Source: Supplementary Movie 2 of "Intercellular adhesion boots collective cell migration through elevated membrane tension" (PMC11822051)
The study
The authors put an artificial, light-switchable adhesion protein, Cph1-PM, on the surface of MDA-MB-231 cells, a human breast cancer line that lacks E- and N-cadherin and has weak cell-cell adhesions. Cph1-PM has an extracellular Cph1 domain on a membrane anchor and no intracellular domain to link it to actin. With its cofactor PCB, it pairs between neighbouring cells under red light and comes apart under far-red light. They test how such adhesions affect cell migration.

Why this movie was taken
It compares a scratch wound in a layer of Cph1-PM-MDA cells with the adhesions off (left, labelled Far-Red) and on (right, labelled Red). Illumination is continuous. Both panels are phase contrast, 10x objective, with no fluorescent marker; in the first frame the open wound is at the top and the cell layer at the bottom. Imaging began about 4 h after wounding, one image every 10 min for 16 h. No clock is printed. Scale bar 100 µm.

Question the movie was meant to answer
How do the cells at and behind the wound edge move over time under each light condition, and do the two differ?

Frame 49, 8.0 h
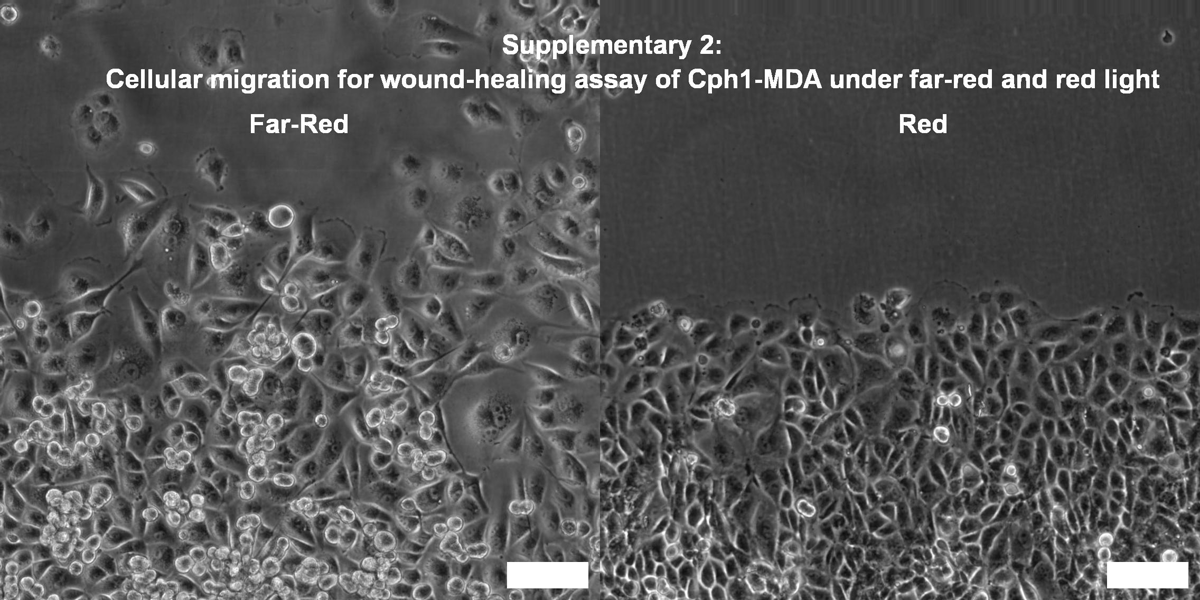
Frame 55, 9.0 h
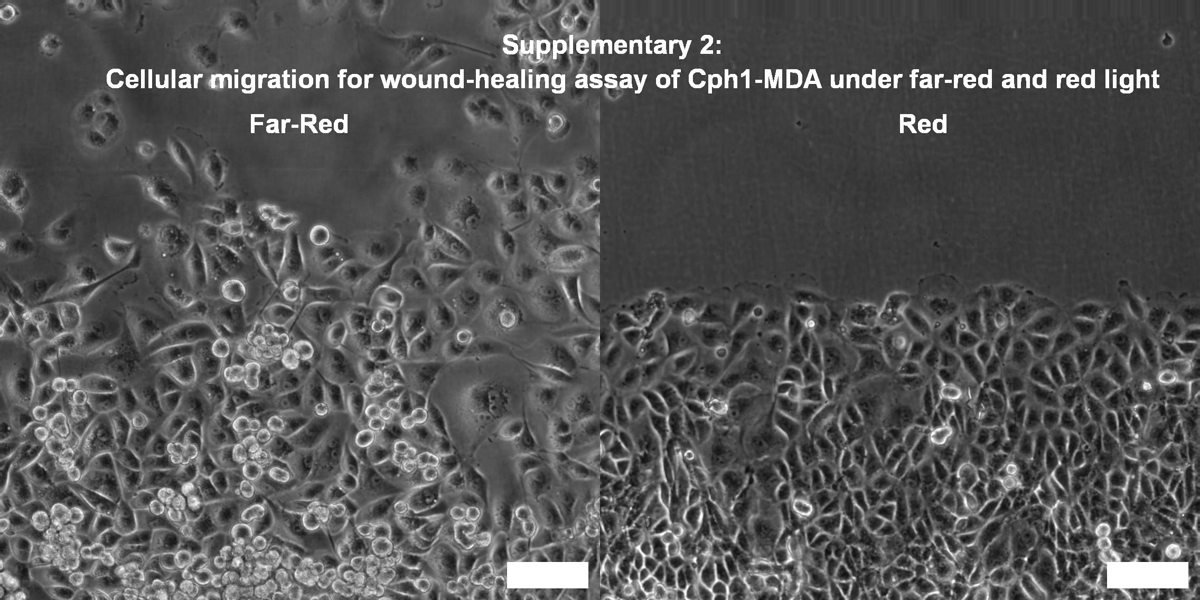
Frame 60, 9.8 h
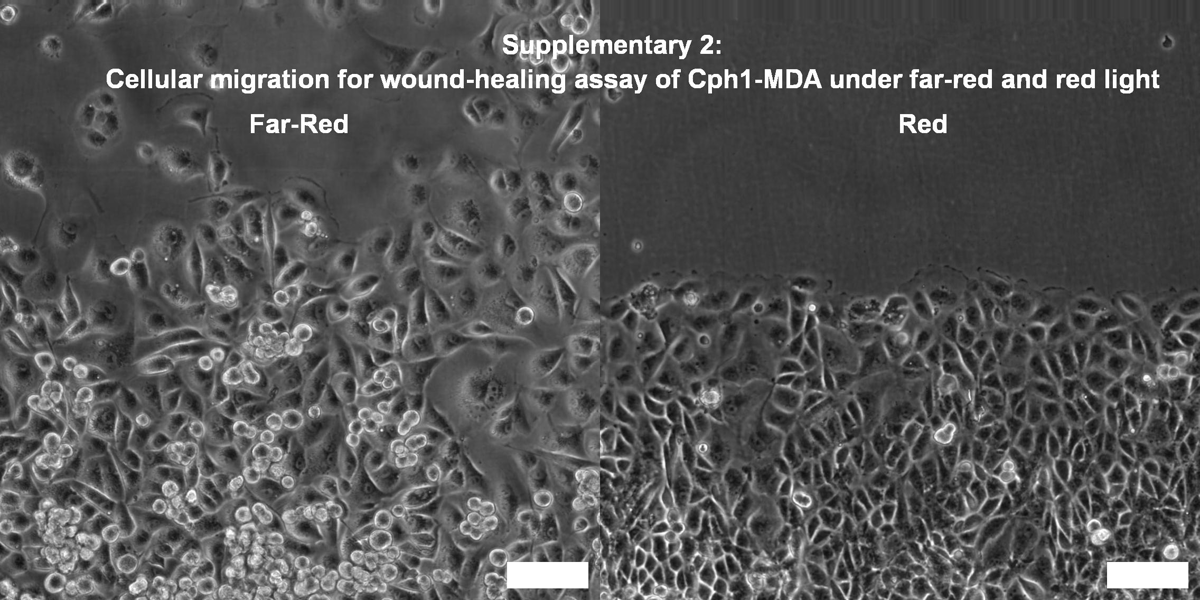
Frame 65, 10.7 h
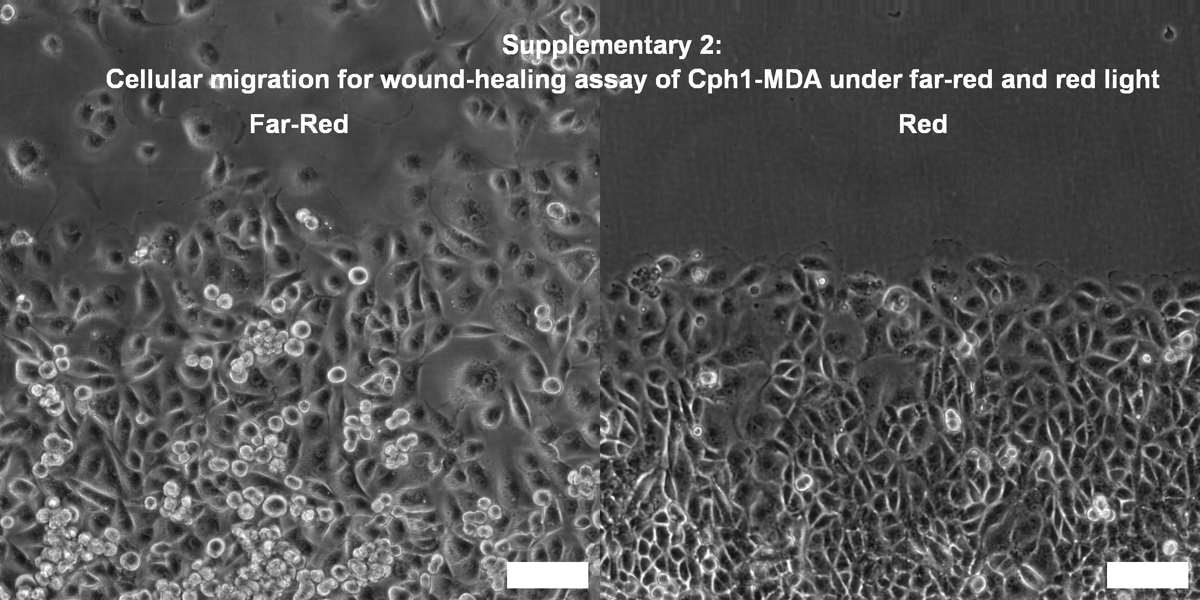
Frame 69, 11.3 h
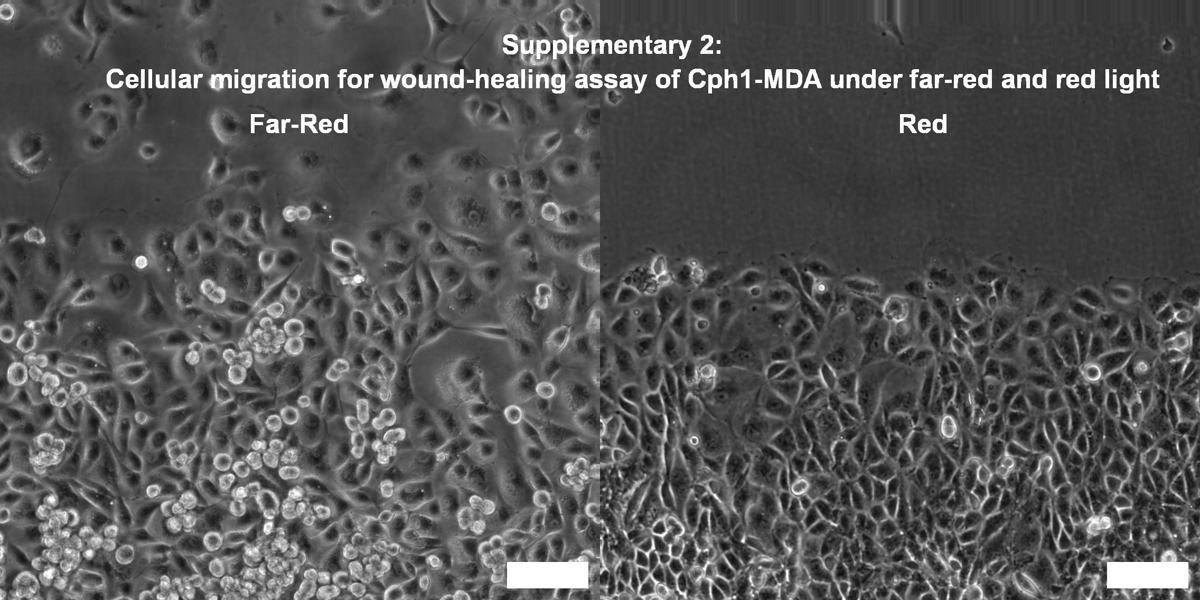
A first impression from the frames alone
Far-red cells lose net advance while red cells keep going. Seen: near-front speeds start alike at about 20 µm per hour. By 12-16 h the earlier measurements give about 5 under far-red and 12 under red, and directedness stays higher under red. Far-red cells still change shape, turn and divide, so they lose directed progress more than activity. Inference: neighbour grip may act as a memory of direction for the group. Alternatives are that far-red cells run into resident cells filling their wound, lose time to rounding, or suffer more stress.

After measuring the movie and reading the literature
Unlinked cells lose forward progress; linked cells slow less
In one wound per light condition, breast cancer cells without the light-switched adhesion lost about three quarters of their forward speed over 16 hours and linked cells about a third, but the unlinked cells were less well directed from the start, the cause is untested, and the paper already plots the difference in slowing.

What counts against a mechanism comes first: the light switch in Movies 4 and 5 gave no light-specific loss of direction, and no movie here matches density or stray cells between conditions. All numbers for this movie come from one wound per light condition.

The late difference is real. The red panel first had to be repaired: it slides down by about 20 px and snaps back in jumps of 11-18 px. After correction, advance toward the wound within 100 um of the original edge falls from 14 to 4 um/h under far-red and from 21 to 14 under red. An independent flow-based line gives 5 versus 13 um/h late.

The two do not start equal. Path speed does (23 versus 22 um/h), but far-red cells turn only 0.62 of their path into advance, against 0.97 under red. That efficiency then halves to 0.28 while path speed falls 42%. Red slows by a third and keeps at least 0.84. The first reader is right that direction is lost more than activity, and wrong about the equal start.

Why far-red fades is not settled. Its wound fills: columns with a bounded gap fall from 28 of 30 to 9-10 by 8 h and 1-2 at the end, against 26-30 under red. At 4-8 h, 14 tracks with open space ahead advanced at 15 um/h and 67 blocked ones at 6. But a second selection of 22 front tracks showed no advantage, the side that filled first was not slower, and Movie 3 slows with few stray cells. Filling is a possible contributor.

The 'memory' idea also lacks support. After switch-off in Movie 4, efficiency stayed at 0.84 for four hours and fell clearly only after six. After switch-on in Movie 5 it drifted from 0.84 to 0.61-0.77. Before the switch, far-red and red front cells were equally directed. Adhesive MCF-7 cells also lost direction, from 0.91 to about 0.7. Closing wounds confound the last hours.

The paper reports straighter, faster front cells at 2-4 h (Fig. 1g,i), plots closure falling more steeply under far-red (Suppl. Fig. 1f) and shows the switch (Suppl. Fig. 4). I found no directedness against time, but Suppl. Fig. 2 was not viewed and no calls remain.

Seen: the changes in speed and direction in these two wounds. Untested: that adhesion steers, that filling removes the cue, or that grip stores direction. Most of it is already plotted, so interest is low.

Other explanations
Steady adhesion effect plus slowing from other causes (general slowing with time, dispersal), filling irrelevant: about 22%; for, both panels slow and the second split is negative; against, red keeps its efficiency.
Stray cells alone: about 10%; for, gaps vanish and the first split; against, second split, left-right comparison, Movie 3.
Neighbour grip as a group memory of direction: about 10%; for, red stays directed for 16 h and in Movie 4 efficiency stayed 0.84 for 4 h after switch-off (0.80 at 4-6 h, 0.63-0.73 at 6-12 h); against, no fall within the predicted 1-2 h, Movie 5 falls similarly under red (0.84 to 0.61-0.77), and far-red is already low at 0-2 h here. Continuous light cannot separate memory from ongoing steering.
Rounding or stress: about 10%; for, many bright rounded cells under far-red; against, rounded-looking tracks were dropped and their share near the front is similar (25-39% vs 18-33%), and the paper reports no light effect on sparse cells or wild-type closure.
Density: 733-840 far-red vs 1000-1147 dark centres per mm2 red, roughly steady; a standing confounder I could not match for, not an obvious cause of the decline.
Registration artefact as the whole cause: under 3%; the difference survives correction.

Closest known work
PMC11822051 (source; the only paper opened): same cells and light; adhesion gives straighter, faster front cells, Suppl. Fig. 1f plots the slowing and Suppl. Fig. 4 the switch. Left as possibly new: only the time course of directedness against path speed, from one wound per condition. Found by search, opening of abstract only, not opened: PMC7996888, wound tracking, says cohesive groups move persistently with velocities self-aligning in time; no adhesion switch. PMC3935829, myoferlin loss shifts breast cancer cells to collective motility; genetic. PMC2656544, E- or P-cadherin in MDA-MB-231; has an intracellular domain. PMC3167843, free space isolated as a trigger of epithelial sheet migration. Searches: checks.

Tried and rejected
Texture-threshold front for far-red: few columns have a gap after 8 h. First PIV run did not finish, repeated at half resolution. Debris tracker fails after about frame 81 when a cell covers it; streak depth used instead. First Movie 3 script failed, rerun; its far-red upper front is under the caption until about 12 h and was ignored. The open-ahead split in red mostly sorts front from back rows. Movies 4 and 5 not drift-corrected (padding 7 px or less). Movies 6 and 7 not opened. The material line in far-red is overtaken by other cells, so 'front' there means the original edge.

